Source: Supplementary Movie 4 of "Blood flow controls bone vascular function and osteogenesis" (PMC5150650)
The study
The authors examine how blood vessels in mouse long bones are arranged, perfused and grow, and how they relate to bone formation, using fixed sections, intravital imaging, altered blood flow and mouse genetics.

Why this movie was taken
It is part of the basic description of vessel growth in postnatal bone, with no drug or surgical change to blood flow. A 10-day-old Flk1-GFP knock-in mouse was anaesthetised, skin and muscle over the metatarsals were dissected away, and the bone was filmed on a laser scanning confocal microscope. Green is GFP in endothelial cells, the cells lining blood vessels; nothing else is labelled. The single panel shows the vascular front. In fixed bone the authors describe two kinds of structure there: loop-like arches and bud-shaped protrusions; two neighbouring buds are in this field. The recording covers 1.5 h in 57 frames (about 1.6 min apart if evenly spaced; the methods give 5-10 min for intravital imaging generally). There is no printed clock or scale bar.

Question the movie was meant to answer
What, if anything, happens to the shape and arrangement of neighbouring vessel structures at the front over time?

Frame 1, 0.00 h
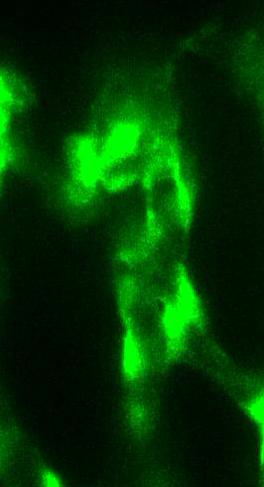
In growing long bone, endothelial cells line columns of capillary that follow the growth plate as its cartilage is resorbed. In other work, hypertrophic chondrocytes there secrete VEGF, which the endothelium senses through Flk1 (VEGFR2); the invading vessels bring oxygen and bone-forming cells. GFP here reports Flk1 expression, so cartilage, blood and osteoprogenitors are present but dark. At this front the vessels end in arches, which join neighbouring columns, and in blunt buds. The movie asks whether buds stay separate, extend, retract or join their neighbours; in other work, fusing neighbouring buds create new arches (PMC10435078).

At the start, two buds sit side by side at the end of a shared column, presumably facing the growth plate. One is a compact cluster of strongly GFP-positive cells, already divided by a narrow dimmer slit between its largest cell and the cell beneath; its neighbour has thinner walls, with elongated endothelial cells flanking a dark space that is probably lumen. Only weak signal lies between them, so I cannot tell whether they already touch or connect outside the focal plane. Behind them, bright cell bodies alternate with thin, dim stretches along the column walls, as expected of flattened endothelium, and a side branch runs toward another vessel. The buds look like broad, multicellular ends rather than single filopodia-bearing tip cells, although a faint process ahead of them reaches toward a separate vessel and finer filopodia could be lost in the blur. A single frame cannot show growth or flow.

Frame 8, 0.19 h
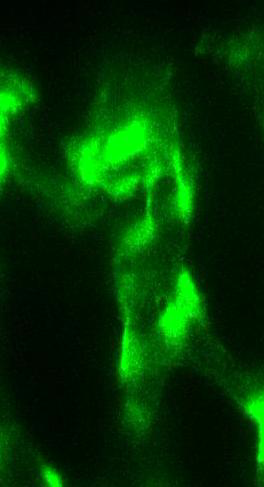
The endothelium at the front is rearranging within an almost fixed outline: over about 11 minutes neither bud clearly advances, but cells in their walls change shape. In the thin-walled bud, the endothelial cell behind the lumen-like space goes from a long oblique band to a shorter, fuller body, while the strand joining it to the bud's roof becomes sharper. Probably its cytoplasm is shifting toward the cell body, leaving a stretched, thin process along the wall.

A dim band between the compact cluster and the vessel on its far side becomes easier to trace, so these two may be linked or approaching each other. That vessel's rounded end is also a candidate for the second bud, so my earlier pairing is provisional. Ahead of the front, a faint process toward another vessel disappears between 0.05 and 0.11 h. It may have retracted, but several cells change sharpness together, so a small focus shift could explain both this loss and the clearer band.

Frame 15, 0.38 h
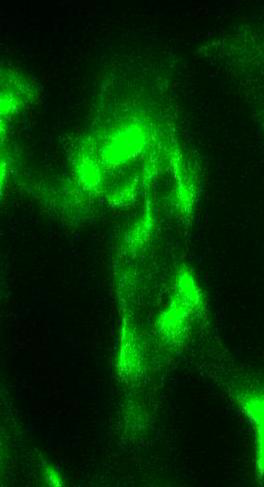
The bud endothelium keeps reshaping without net advance, but the compact cluster is already loosening inside its nearly fixed outer edge. The cell beneath the largest cell has moved steadily back toward the column, and the slit between them has widened by about half since the start and darkened. On the side facing the far vessel, the flank cell draws its broad outline into a denser oval, and a dark gap opens between it and the largest cell by 0.35-0.38 h. Probably cells are shifting along their contacts; spaces forming between them are possible, but one optical plane cannot show a lumen.

Behind the lumen-like space, the wall cell stays short. It narrows, and its signal fills the base of its thin strand, so cytoplasm is probably shifting within the cell rather than the cell lengthening.

Ahead of the front, a faint beaded process bridges, or almost bridges, to the other vessel from 0.27 to 0.35 h, then parts from it. Its return favours an exploratory protrusion over a lasting retraction, though focus drift remains possible. The dim band beside the cluster persists and brightens, without evident fusion.

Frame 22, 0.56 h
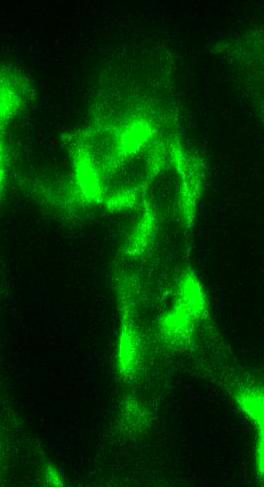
The compact bud is opening into a ring of endothelial cells around dark spaces, which makes hollowing, raised as a possibility at 0.38 h, more likely. The slit between its largest cell and the cell beneath continues its earlier widening and darkens further. A second space, roofed by a thin process, appears between the largest cell and the flank cell by 0.48 h and enlarges through 0.56 h. Meanwhile the flank cell stretches from an oval into a column, the lower cell flattens into a bar, and the largest cell shortens, drawing away from the flank.

Probably these cells are spreading along the edges of an expanding lumen while keeping thin contacts. Rearrangement around unlabelled cells, or a focal shift into an existing cavity, could look similar. The column also changes: the wall cell behind the buds lengthens, and the thin dark gap behind it roughly doubles in width.

In the neighbouring bud, the lumen-like space becomes rounder and more clearly walled. Only a thin endothelial partition now separates the two buds' spaces, so they adjoin, but I see no opening between them. The process ahead and the other vessel have parted, leaving a gap about a quarter as wide as the paired buds. The front still has not clearly advanced.

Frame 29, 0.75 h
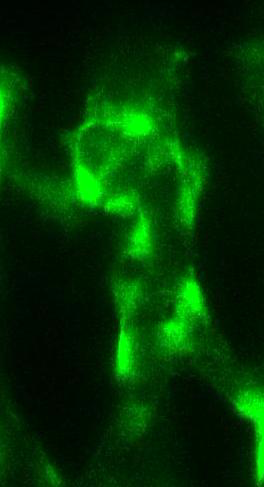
The compact bud is opening its outer space into a rounded chamber, the strongest evidence yet for hollowing. The process roofing it sharpens from 0.59 h and bows outward into a smooth arc by 0.70-0.75 h. The largest cell moves forward by about half its own length and turns to lie along the roof, while the lower cell stays back, so the distance between them grows by more than half. The flank cell's column shrinks to a compact body at the base, leaving a thin process along the wall. Probably endothelial cells are thinning around a growing lumen; whether blood pressure drives it cannot be seen here. The wall cell farther back thickens and then shortens as the dark gap behind it widens again, so the column is remodelling as well.

A diagonal septum still divides this chamber from the inner space. The partition between the inner space and the neighbouring bud's lumen persists to 0.67 h and is lost by 0.75 h, so these two may be merging. It could instead have left the focal plane: vessels to either side of the column have been dimming while the branch behind it has brightened, as expected if the plane is slowly shifting.

Ahead, the process beside the thin-walled bud gains a bright tip, consistent with renewed probing, although the gap to the other vessel stays open.

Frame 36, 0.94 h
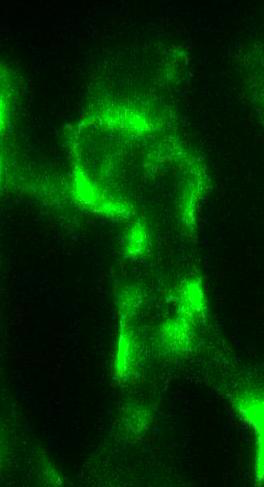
The inner space and the thin-walled bud's lumen now look like one endothelium-lined space, while the outer chamber remains partly divided from it. The partition that was lost by 0.75 h has not re-formed; only a hook of endothelium from the thin-walled bud still projects into the cavity. The diagonal septum dims by about a third by 0.94 h, most strongly near the roof, but a strand is still traceable from the flank across most of the space. Roof and flank cells stay bright, so general dimming is unlikely, but a tilted septum could be slipping out of the focal plane, and no flow is visible to prove continuity.

The surrounding cells are spreading into a shared wall: the roof cell lengthens from an oval into a band, and the flank and lower cells close the gap between them, forming a crescent by 0.91-0.94 h. Probably endothelial cells are withdrawing from the internal partitions while extending their outer contacts. The roof stops moving forward after about 0.80 h, so steady inflation, which the arc at 0.75 h suggested, now looks less likely than remodelling of cell contacts.

Behind the buds, the wall cell loses its strand toward them and rounds into a compact body by 0.86 h, and the dark gap behind it grows into a broad space. Lumen is probably opening there too, or the plane is entering an existing one.

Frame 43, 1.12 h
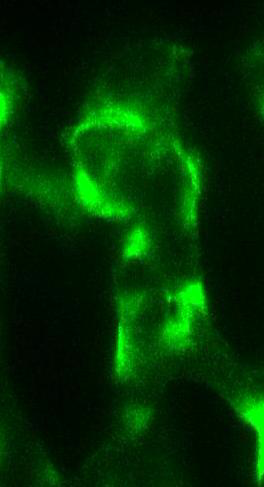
The endothelium is now consolidating the shared wall more than opening the space further. Along the thin-walled bud, the outer wall cell loses its outward bulge between about 0.99 and 1.02 h and becomes a narrower band, while the hook that projected into the cavity fades to a faint patch by 1.12 h. Probably this cell is flattening along the common wall and withdrawing its inner process, although the hook could have tilted out of the focal plane. The roof cell curves more smoothly into the flank by 1.10-1.12 h, and the small protrusion at that corner becomes rounded. Between roof and lower cell the space holds its length.

The diagonal septum is still traceable as a dim strand, no fainter than at 0.94 h, so the outer chamber is only partly merged with the rest.

Ahead, the process loses its compact bright tip and broadens sideways, again suggesting transient probing, while the vessel it once reached has dimmed and lies far from it. The dim band toward the far vessel persists without a distinct junction.

Remodelling extends into the column. The dark space behind the compact wall cell keeps widening, and the large endothelial cell on the other wall, which surrounds a small dark pore, sharpens its forward part into a wedge. Cells hold their order, but the change is not confined to the buds.

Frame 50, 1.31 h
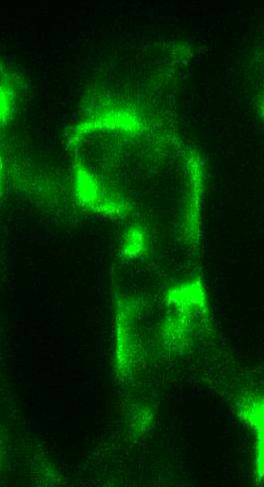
The joined space is settling into an arch-like cavity as its endothelium spreads along the outer wall, but it is not fully clear inside. The outer wall cell, still kinked at 1.15 h, straightens by about 1.23 h. Its bright body then reaches farther back toward the column, while its forward end, leaning toward the roof, thins to a dim strand. Probably the cell is sliding or redistributing cytoplasm along the wall. The diagonal septum dims further, by roughly a third, while the roof cell keeps its brightness. A faint strand still stands out between the outer chamber and the rest of the space at 1.31 h, so the septum is thinning or tilting away rather than gone.

The column goes on remodelling: the wedge-shaped endothelial cell behind the cavity becomes a bar with a sharp forward edge as its rear part dims, and the dark space beneath the opposite wall cell grows into a rounded, thin-walled chamber. Probably this is widening lumen, though a slow focal shift could expose a space that already existed.

Ahead, the process spreads its tip sideways in both directions, most clearly around 1.23-1.26 h, consistent with continued probing, but reaches no visible partner. The front itself has not clearly advanced.

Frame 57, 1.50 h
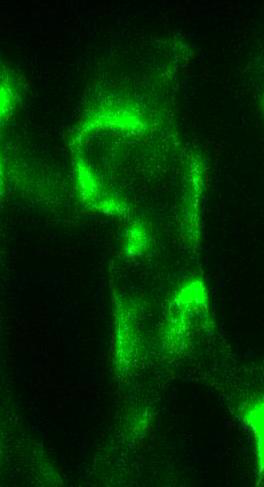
The endothelium now holds the joined space rather than opening it further. The partition between the buds has not re-formed through 1.50 h. The diagonal septum does not recover either, but a faint strand still stands out from the darker spaces on its two sides, so the outer chamber may remain partly divided. Lasting loss of the partition argues against a brief focal shift, but not against a slow one: the separate vessel ahead has lost about half its signal since the start while the roof cell stayed bright. Without a flow marker, one plane cannot prove a continuous lumen.

The surrounding cells keep adjusting: the flank cell tapers toward the roof, making that corner a smoother curve, while the lower cell gathers into a more distinct body, still joined to it. Between the roof cell and the outer wall there is only a dim, thin strand, so the arch is probably closed there by flattened endothelium, but I cannot confirm it. In the column, the bar-shaped cell rounds into a cap, and the dark chamber across from it is now several times as wide as the slit seen at the start.

Ahead, the process draws its side arms in without finding a partner. Over 1.5 h, then, neighbouring buds apparently became one arch-like, incompletely cleared structure by rearranging walls, without clear advance of the front.

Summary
In growing bone, endothelial cells at the vascular front follow resorbing cartilage; in other work, VEGF from hypertrophic chondrocytes guides them through Flk1. Here the Flk1-GFP endothelium remodelled almost in place. At 0.00 h a compact endothelial cluster, divided by a narrow slit, sat beside a thin-walled bud with a lumen-like space. Until 0.38 h cells changed shape and the slit widened by about half as the lower cell moved back. A second space appeared by 0.48 h and became a rounded chamber by 0.75 h, as the roof cell moved forward and its distance from the lower cell nearly doubled between 0.54 and 0.86 h. The partition between the buds was lost between 0.67 and 0.75 h. The diagonal septum dimmed but remained a faint strand to 1.50 h. Meanwhile roof, flank and lower cells spread into a curved wall, the opposite wall cell flattened, and a dark space in the column behind widened throughout, from a slit to a rounded chamber. Probably the cells exchanged internal contacts for outer ones as lumens joined. The front did not clearly advance.

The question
The neighbouring buds apparently merged into one arch-like structure by rearranging their walls rather than by extending, as reviewed for bone, where fused buds form new arches (PMC10435078). The movie answers this partly. The change in arrangement is clear: a slit cluster beside a small space at 0.00-0.38 h, a septated chamber open toward the neighbouring lumen at 0.75 h, and one arch-like cavity crossed by a faint septum at 1.12-1.50 h. Fusion itself is less certain. Vessels beside the column dimmed while the branch behind it brightened, mostly in the first 0.8 h, so the focal plane may have shifted slowly; the partition could have left it. The closure between roof cell and outer wall is only a dim strand, and no flow marker shows a continuous lumen. The pairing is also provisional, because the far vessel's rounded end could be the second bud. This is one site.

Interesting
The compact cluster opened before the partition was lost, so hollowing may precede bud fusion. In zebrafish anastomosis, luminal pockets likewise form first and connect later (PMC8380458). I am moderately sure of the sequence, less so that the spaces are lumens; in the paper's dextran recording, tracer does fill column interiors bounded by GFP-positive walls close to the front. Volumetric imaging with injected dextran, plus apical podocalyxin staining in fixed buds, would test this.

Wall cells shortened, lengthened and rounded within minutes while the outer outline barely moved. This could reflect cells sliding over one another as junctions turn over; in zebrafish, junctional lamellipodia that drive such movement cycle over about 6 min (PMC6119192). I am confident of the shape changes but not the cause; focus drift may exaggerate them. Mosaic labelling of single cells with a VE-cadherin reporter would separate sliding from cytoplasmic flow.

A fine process ahead of the thin-walled bud touched or nearly touched a separate vessel at 0.00-0.08 h and again near 0.35 h, then the two parted. It brightened by 0.75 h, spread sideways from about 1.10 h and drew in again without a visible partner. It may be exploratory, choosing future connections. I am unsure, since the other vessel also dimmed and a focal shift could separate them. Longer z-stacks with membrane-labelled endothelium, with and without VEGFR2 blockade, would test this.

